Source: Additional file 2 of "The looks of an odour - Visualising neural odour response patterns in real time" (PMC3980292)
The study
The authors write software that processes calcium imaging movies while they are being recorded, and test it on the honeybee antennal lobe (first olfactory centre of the brain, made of units called glomeruli) and the fruit fly antenna.

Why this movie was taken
It documents a live experiment on a forager honeybee (Apis mellifera). Projection neurons of the antennal lobe are stained with the calcium dye Fura2-dextran. The movie is a screen capture of the program, not a direct microscope film. Left viewer: raw fluorescence, ratio of images excited at 340 and 380 nm. Middle ("Map"): the program's current division of the image into regions of pixels with correlated activity; the paper gives no meaning for individual map colours. Right ("Multiply"): processed version of the current image (low-rank approximation), blue (minimum) to red (maximum), with limits updated during the experiment. Below: settings and a text log. The log gives the image size as 174x130 pixels. Odour times, playback speed and scale are not stated for this file.

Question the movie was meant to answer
What do the map and the processed image show as frames arrive, and how do they compare with the raw image?

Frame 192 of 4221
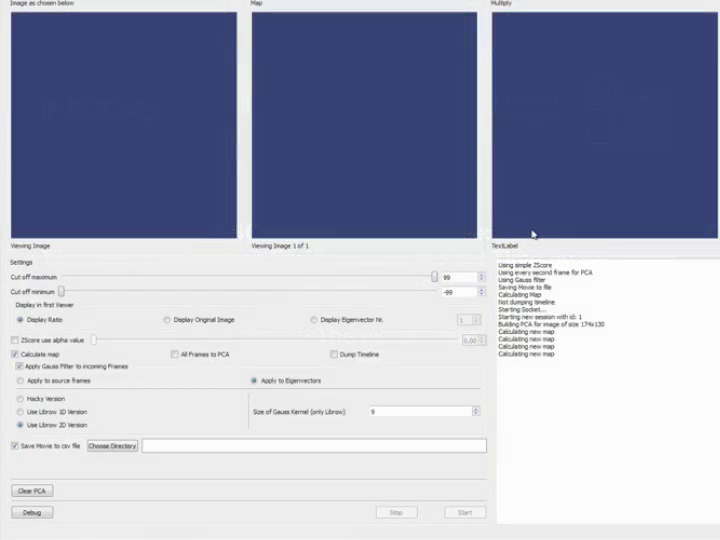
The system is the antennal lobe of a living forager honeybee, the first odour-processing centre of its brain. From other work, olfactory receptor neurons in the antenna send axons to about 160 glomeruli, with neurons expressing the same receptor generally converging on the same glomerulus. There they excite projection neurons, while local neurons, many of them inhibitory, reshape activity between glomeruli. Projection neurons then carry the result to the mushroom bodies and lateral horn, so an odour is represented by which glomeruli respond, how strongly and when.

Fura2-dextran restricts the readout to the stained projection neurons: when calcium rises in their dendrites, the 340/380 ratio rises. Dendrites sharing a glomerulus receive common input, so their pixels should fluctuate together. The experiment probes whether this shared activity can reveal glomerulus-like units while the recording is still running.

For now the projection neurons' state cannot be read. All three viewers are uniform, with no lobe outline, glomerular pattern or local calcium rise, although the log reports a started session, PCA building and four map calculations. The blank viewers therefore probably mean that nothing has been drawn yet; they are not evidence that the neurons are silent, since projection neurons are known to be spontaneously active even without odour.

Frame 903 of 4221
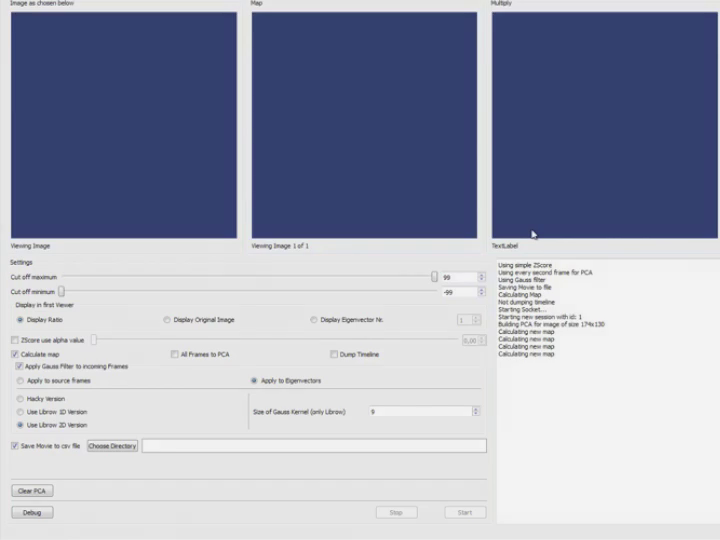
The projection neurons' activity is still unreadable: over about 700 movie frames, no antennal lobe outline, glomerular unit or calcium change appears in any viewer. The slight dimming by the end also affects the surrounding program window, so it is not a fall in calcium.

The log has stayed at four map calculations. That supports the earlier view that the blank viewers are not a biological reading. A stained living lobe would be expected to give at least uneven resting fluorescence, because dye loading and tissue thickness vary, and live camera data would add noise. Probably the screen capture is being held still, or the program is waiting for new images; these frames cannot separate the two. Either way, this stretch says nothing about whether the bee's glomeruli are at rest or responding to an odour, and it gives no test yet of whether correlated pixels correspond to glomeruli.

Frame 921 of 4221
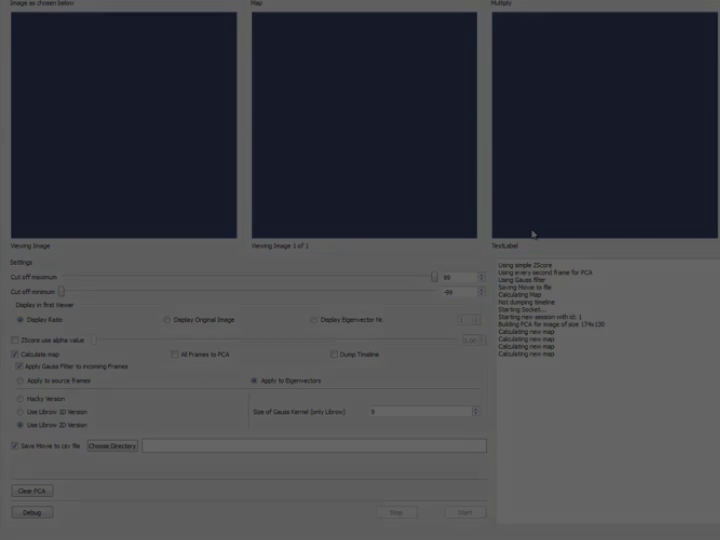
The projection neurons show no readable change here. The whole program window, text and buttons included, darkens steadily and together over 18 movie frames, while the log stays at four map calculations. Calcium falling in glomeruli would lower the Fura2 ratio only inside the image viewers, and bleaching would dim only the dye signal, so neither can explain this.

The fade is almost certainly a video-editing transition, which favours the earlier idea that the capture was being held still, although the program may also have been waiting for images. It also means that movie time may not match the bee's time: an unknown stretch of neural activity could be cut out between this scene and the next. Any pattern that appears after the fade therefore cannot be taken as a response that began during it, and its delay from an odour cannot be read by counting movie frames across the break.

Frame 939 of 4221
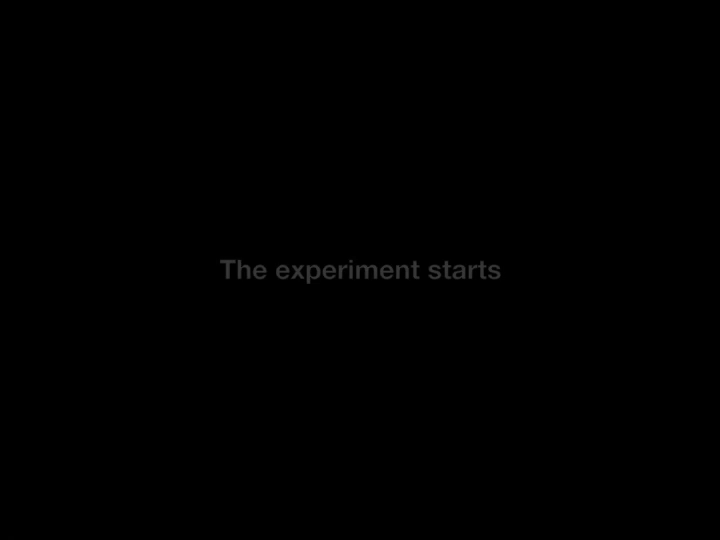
The projection neurons are not shown in this interval. The program window fades to black and a title, "The experiment starts", appears, confirming that the dimming was a scene change and not a calcium signal. The title also places the blank viewers before the experiment proper, so they cannot serve as a resting baseline for the glomeruli. It makes the program waiting for images at least as likely as a held capture, so my earlier preference for the latter was too strong. The four logged map calculations remain unexplained.

The start of the experiment need not be the start of an odour. The first lobe images could show only uneven dye loading and spontaneous projection-neuron activity, which in other bee recordings is present without odour. An odour response would need a later, local rise in the Fura2 ratio, and even then no odour time is given to tie it to.

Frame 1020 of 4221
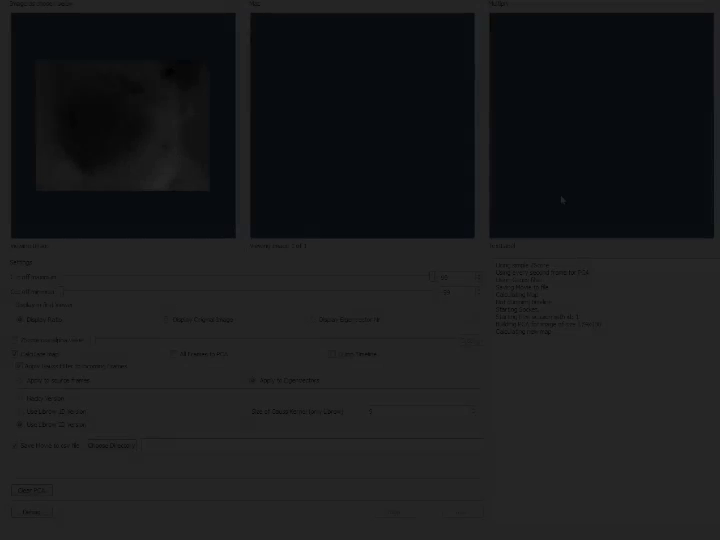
The bee's brain tissue becomes visible for the first time: the raw viewer shows a broad, rounded area of low Fura2 ratio surrounded by a higher ratio. The rounded area is probably the antennal lobe. Fura2 with little bound calcium is excited well at 380 nm, so stained projection neurons near rest can give a lower 340/380 ratio than the surrounding, mostly unstained tissue. Uneven background light or tissue depth could also contribute, because a ratio cancels dye loading only if background is small or subtracted. Individual glomeruli cannot be told apart, and this single faded-in view cannot show whether any are active.

The Map and Multiply viewers are still empty. Finding dendrites that share a glomerulus requires calcium to fluctuate over several images, and the anatomy in one image cannot supply that. The log now ends after one "Calculating new map" entry, not four, so this is probably a new session or an earlier point in the recording.

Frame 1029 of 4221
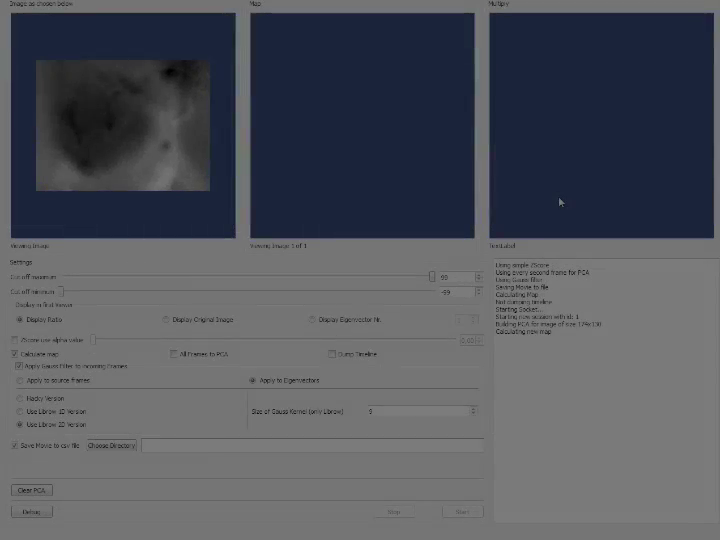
The projection neurons show no calcium event here. The raw image brightens together with the whole program window, so this is the end of the title transition, not a rising Fura2 ratio.

The clearer view does reveal more anatomy. The rounded low-ratio area, still probably the antennal lobe, contains narrow darker streaks, and a higher-ratio band with a small dark spot runs along one side. The streaks are elongated, whereas glomeruli are roughly ball-shaped, so they are more likely tracheal branches, gaps between glomeruli or strongly stained tracts; one static ratio image cannot separate these. Nor does the brighter band mean more active neurons: tissue with little dye can give a high ratio from autofluorescence and scattered light.

Glomerular borders remain unresolved. The Map and Multiply viewers stay empty and the log still ends at one map calculation, so shared activity among dendrites has not yet been turned into a displayed pattern.

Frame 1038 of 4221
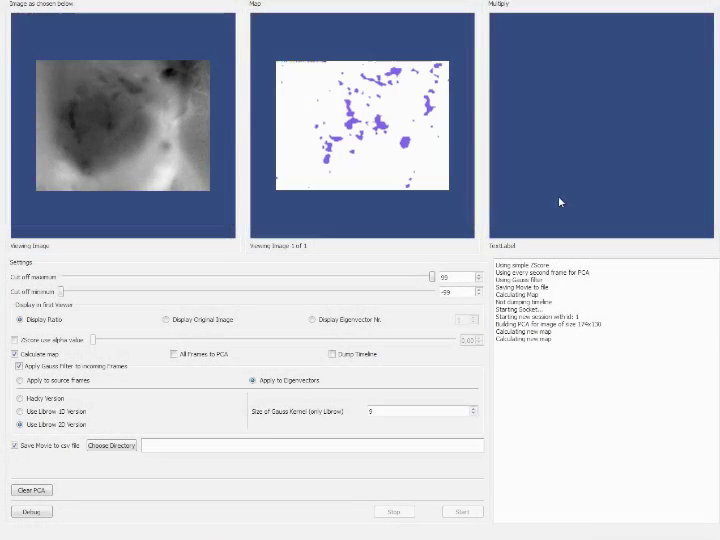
The lobe's pixels now receive their first division by shared fluctuation, but this probably does not yet show glomeruli. With the second logged calculation, the Map fills abruptly with irregular patches on a blank ground, while the raw ratio shows no local rise beyond the end of the fade. The step is therefore a computed result arriving, not neurons suddenly becoming active.

Several patches lie at or close to the streaks inside the presumed lobe, and one nearly overlies the small dark spot beside it, outside the lobe. Small movements of the living brain, from haemolymph pumping or muscle, would shift such sharp borders and make their pixels vary together without any calcium change. That is my guess. Projection neurons firing spontaneously could contribute, but their dendrites should give compact, rounded units confined to the lobe, and few images have probably been used so far.

The Multiply viewer remains empty, so no processed activity can be compared yet.

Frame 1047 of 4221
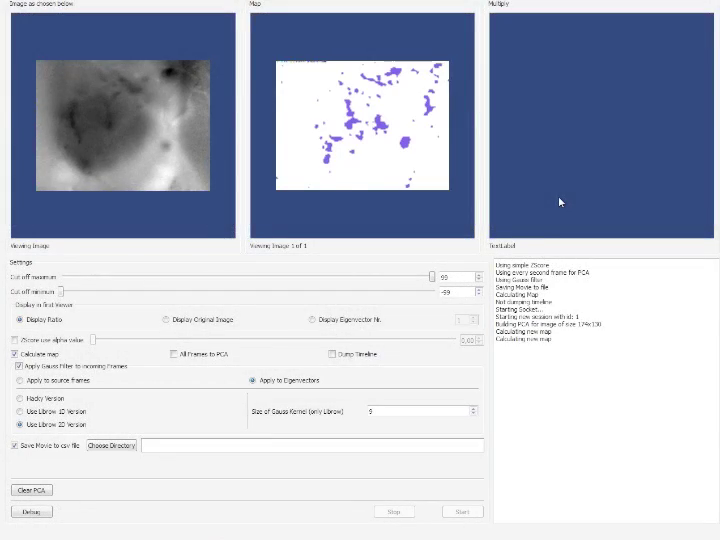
The projection neurons show no calcium event that can be resolved here. The raw ratio keeps the same layout, with the presumed lobe low and the band beside it high. Its small gain in clarity comes with a slight brightening of the Map's blank ground, so it is most simply the last of the fade. A weak response could still be hidden: in other Fura2 recordings from bee projection neurons, an example odour response changed the ratio by about 10% and background activity by much less (PMC3825135), while the fixed differences between tissues here look much larger.

The streaks and the dark spot hold their positions, so this interval gives no direct support to my guess that brain movement shaped the first map. It does not exclude it either: shifts smaller than a pixel, or between the sampled frames, would be missed. The Map and log are unchanged, so the division still rests on the same early images, and no new grouping tests whether its patches are glomeruli.

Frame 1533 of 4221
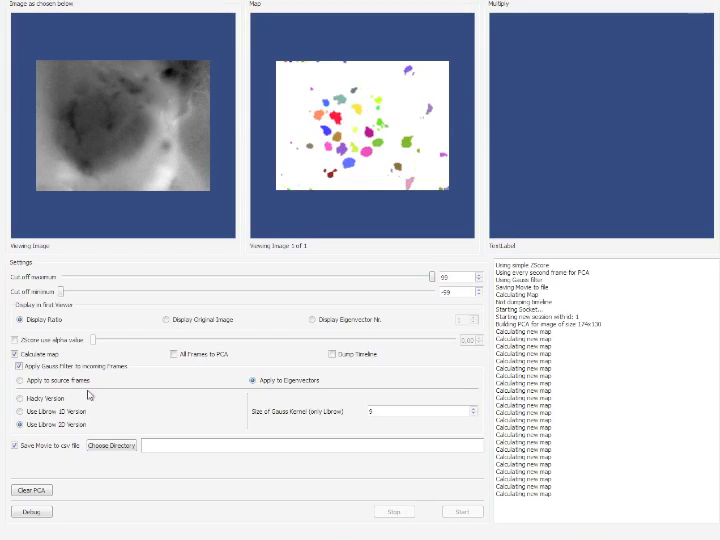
The projection neurons' shared fluctuations now divide the presumed antennal lobe into units that look more like glomeruli. As the log grows from two to about 23 calculations, irregular patches give way to compact ones, about 20 of them within the lobe, while large ragged patches that come up at the image margins shrink or vanish. As images accumulate, dendrites in one glomerulus probably keep fluctuating together through common input, whereas chance noise correlations average out.

The raw ratio supports this. No rise stands out by eye, but followed over time several lobe units, including the large one beside the high-ratio band, fluctuate as compact, filled areas. The units are therefore in the recording and are not made by the program's Gauss filter. The small dark spot outside the lobe, which also carries a patch, shows no such area; its fluctuations follow tissue edges, so movement or light probably produces that patch.

Glomeruli in bees without odour have their own spontaneous activity, enough to separate them in long recordings (PMC3817809), so these fluctuations need no odour; nor do they exclude one.

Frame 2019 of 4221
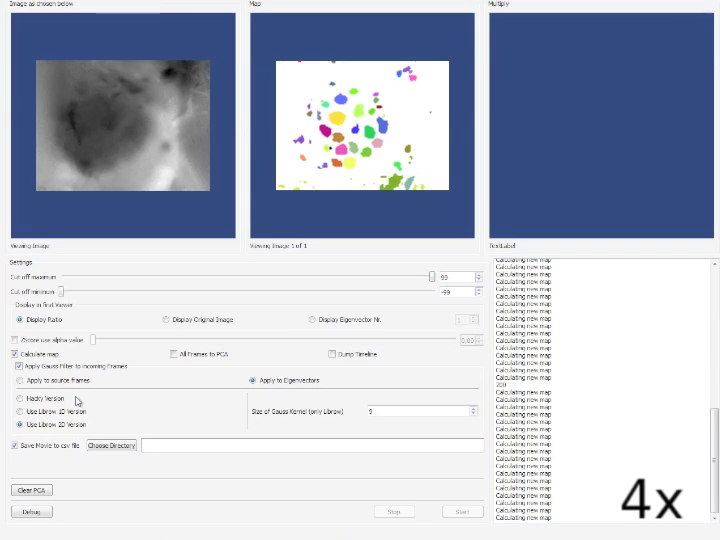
The projection neurons' shared fluctuations now keep picking out the same places in the lobe, as expected if the units are glomeruli, whose positions are fixed by anatomy. More than a dozen compact patches in the presumed antennal lobe return to nearly the same positions they held at the start of this interval, although their map labels are reassigned at each recalculation. By contrast, patches along the lower margin, over bright tissue outside the lobe, swell, fragment and shrink. Weak dye signal, slow light changes or tissue movement probably dominate there.

Successive maps share data, so recurrence alone would be weak evidence. But the raw ratio at several of these units also fluctuates as a separate, filled, round area, which neither the tissue outside nor the dark spot does. That favours glomeruli over fixed structures such as the streaks.

No single rise stands out in the raw ratio, so the driving activity could be spontaneous or odour-evoked. The log's 100 and 200 are probably image counts. Playback is marked 4x by the later part, so faster map changes there do not mean faster neurons. Multiply remains empty.

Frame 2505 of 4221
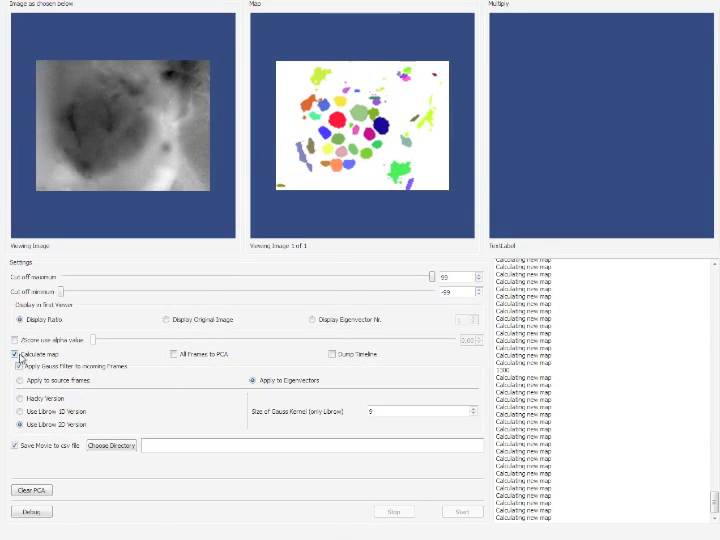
The projection neurons' shared activity keeps marking the same units while the log runs from 200 to past 1300, probably about 1,000 more images. Most of this passes at a marked 20x, so the quick succession of maps is not fast neural change. About 15 compact patches in the presumed antennal lobe recur, and several have filled out with narrow gaps, as expected for neighbouring glomeruli.

The tissue itself drifts slowly by about one and a half image pixels, roughly a tenth of a large unit's width, and the lobe patches shift with it by a similar amount in the same direction. Units that travel with the tissue belong to it; a pattern fixed in the optics or the program would stay behind. The drift levels off before the end.

Outside the lobe, patches grow along its flank and the image margins, ragged or elongated and changing shape between maps. I suggested earlier that margin patches were chance noise averaging out; their return means that was incomplete. The drift, or slow light changes, could group such pixels over a long recording. A patch persists by the dark spot.

No local ratio rise stands out, so the neurons' fluctuations could still be spontaneous or odour-evoked.

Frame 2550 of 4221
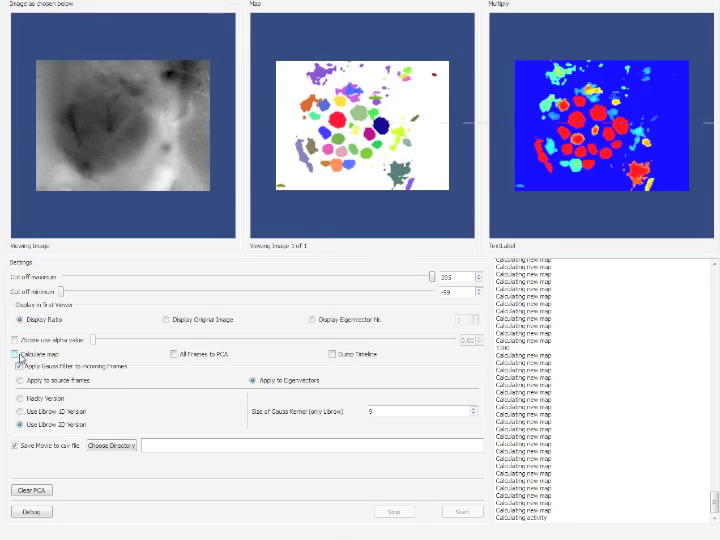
The projection neurons' activity is now displayed unit by unit, but this first processed image is not evidence that they all fired. The Map box is unticked, the log adds "Calculating activity", and Multiply fills in a single step while the raw ratio shows no matching local rise. So the onset is a switch from finding units to reading them out.

Most compact units in the presumed antennal lobe sit near maximum at once, with one or two lower. Known odours usually drive only some glomeruli strongly, so a shared offset or unsettled display limits probably explain this; the upper cut-off has just jumped from 99 to 395. An elongated patch on the lobe's flank and a ragged one outside it are also high, so the signal is not purely neural.

Lobe units barely moved before the switch, whereas ragged patches spread above and beside the lobe. If the Map is now fixed, later differences between units can be followed as activity, cautiously.

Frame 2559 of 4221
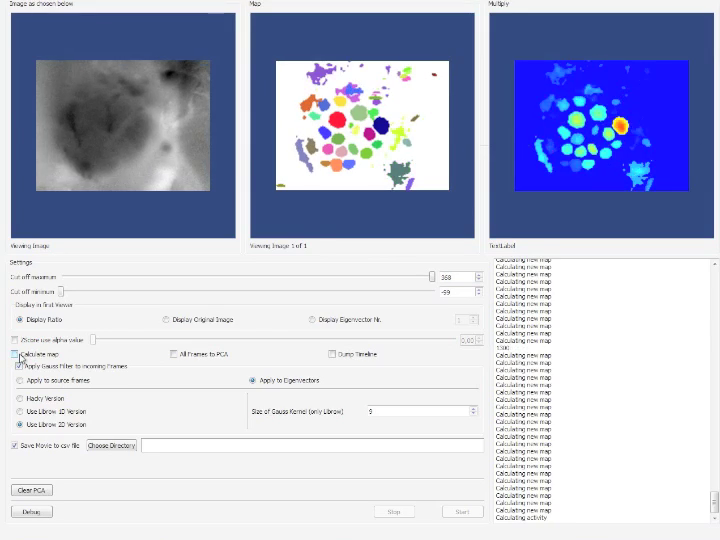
One projection-neuron unit now stands out: a large, compact patch at the lobe's edge, facing the high-ratio band, sits far above its neighbours, which spread over low to middle values. Because projection neurons in one glomerulus share receptor input, a single unit well above the rest is what selective glomerular activity would look like, whether odour-evoked or spontaneous.

The general fall since the last frame is probably not calcium leaving the neurons. Units that were at maximum are now middling, and those that were middling are near minimum, as expected if the first image was drawn with the old upper limit of about 99 and this one with limits near 368. This favours unsettled limits over a shared offset as the cause of the earlier saturation, which could have hidden this difference already.

The Map is unchanged, so the unit can now be followed. It is separate from the dark spot, but lies at a sharp tissue border where movement could mimic calcium. The raw ratio shows no resolvable matching rise.

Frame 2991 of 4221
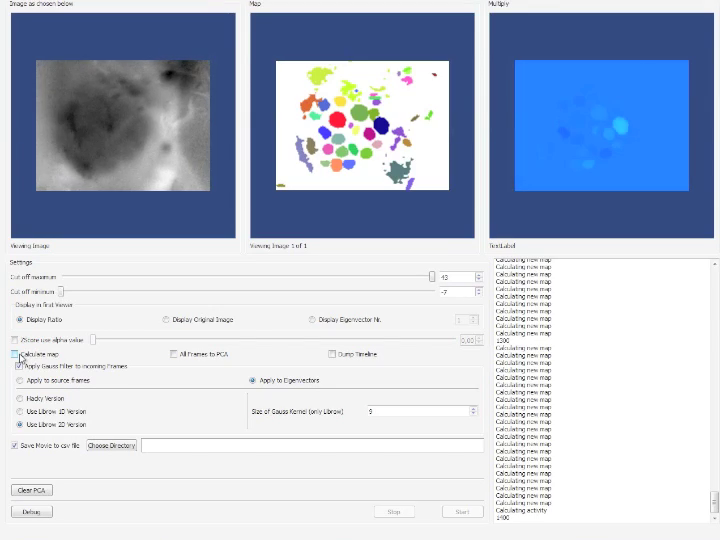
The projection neurons settle into weak, unit-by-unit fluctuations around a common level, with no sustained odour-like pattern. The shared elevation fades smoothly in the lobe units and in ragged patches outside the lobe; the lobe-edge unit keeps its lead longest, for about 150 movie frames. No matching decline occurs in the raw ratio at that unit, so this is almost certainly the readout settling after the switch and not calcium leaving the glomeruli. The upper limit meanwhile drops from 368 to 43, which should make a constant signal look stronger, so the processed values themselves have shrunk.

What remains looks more local. The lobe-edge unit and its small inner neighbour rise slightly together and later fall below the common level together; the edge unit then recovers and is highest at the end. Spontaneous firing in two glomeruli with overlapping input could do this, but noise is not excluded while the changes are so small. The raw ratio follows some units only weakly.

The edge unit's early lead therefore cannot be taken as selective activity. The Map also had one more update before becoming fixed.

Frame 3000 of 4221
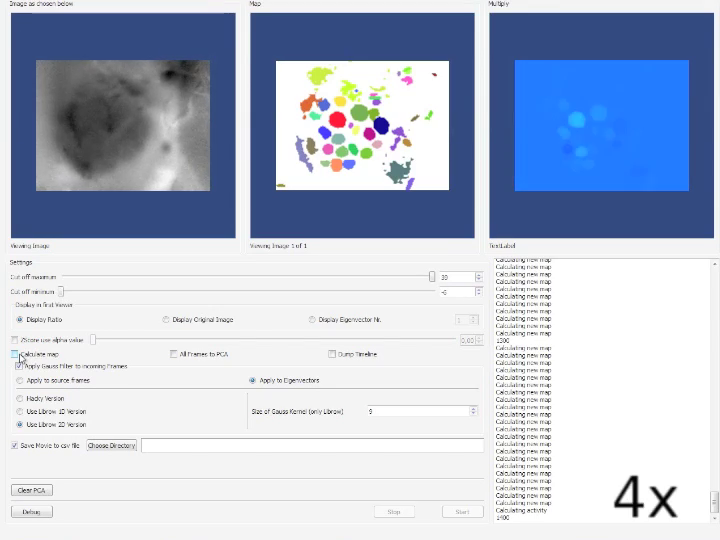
Elevated projection-neuron activity moves between units: the lobe-edge unit falls back to the common level, while a large unit on the opposite side of the presumed lobe and a smaller one below it become highest. A small unit beside the latter dips slightly below the common level. The display limits change only from about 43 and -7 to 39 and -6, and rescaling cannot reverse the units' order, so their processed signals did change relative to one another.

The raw ratio agrees when averaged within units: it falls at the edge unit and rises at the large one, and units that gain in the processed view tend to gain in the raw view. The program has therefore enlarged a change already in the recording. The tissue is almost still here, and the ragged patches outside the lobe barely change, which argues against movement and a whole-field light shift.

Such turnover is what spontaneous firing in separate glomeruli would look like, perhaps shaped by local inhibition. The highest units remain well below the display maximum, so an odour response is not established. The 4x label appears here, so the apparent speed is probably exaggerated.

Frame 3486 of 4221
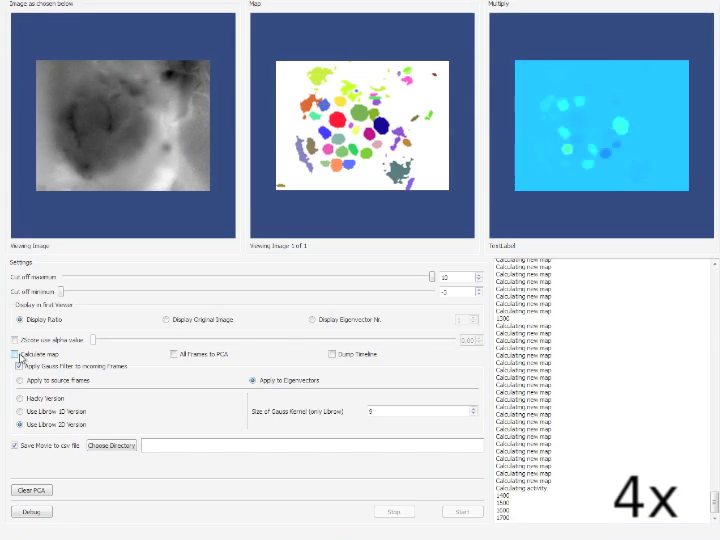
The projection neurons now show brief, strong single-unit rises over roughly 300 more images. The lobe-edge unit climbs well above the others several times and once nearly reaches the display maximum, with its small inner neighbour high beside it; each rise is gone by the next few images. Between rises the edge unit repeatedly drops to the bottom. The large unit across the lobe and a lower-lobe unit also have a short peak each. Such short events fit spontaneous bursts in separate glomeruli, but a brief odour pulse cannot be excluded because 4x playback hides their course.

The raw ratio rises in the same places. At the edge unit it brightens as a filled, round area with no dark counterpart across the lobe border, as calcium would and a sideways shift would not; the tissue moves by less than half an image pixel.

The lows could reflect local inhibition silencing ongoing firing, but calcium decreases in these neurons are known to be small (PMC3825135), and the limits narrow from about 39 and -6 to 10 and -3, so small dips reach the bottom colour. This narrowing, not calcium, also makes the common level look higher.

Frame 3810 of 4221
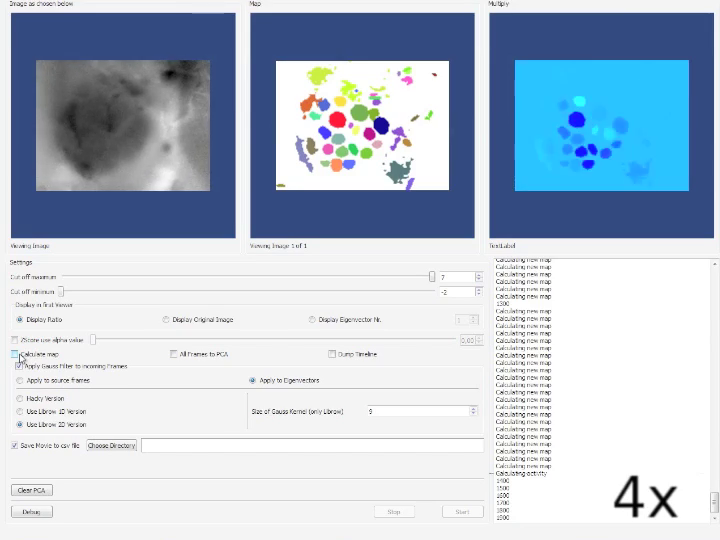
The projection neurons keep firing in brief, separate peaks over roughly 200 more images. The lobe-edge unit rises high several times and once reaches the display maximum, while two lower-lobe units peak at or between these times. Its small inner neighbour follows it only in part: it has strong peaks of its own while the edge unit is near the common level. In the last images the lobe flips quickly from many units high to many low, including the large unit across the lobe, so the final lows are a momentary state and not a gradual decline.

The raw ratio within units changes with the processed signals and only weakly with those of other units, so these peaks are in the recording. Once, the flank patch and ragged patches outside the lobe rise together, as a light change or movement would produce; the lobe peaks do not show that shared pattern.

Spontaneous firing pausing and restarting would explain the swings, perhaps with local inhibition. With limits narrowing to about 7 and -2, the lower bound is close to the common level, so modest dips can reach the bottom colour. Without odour times, none of the peaks can be called a response.

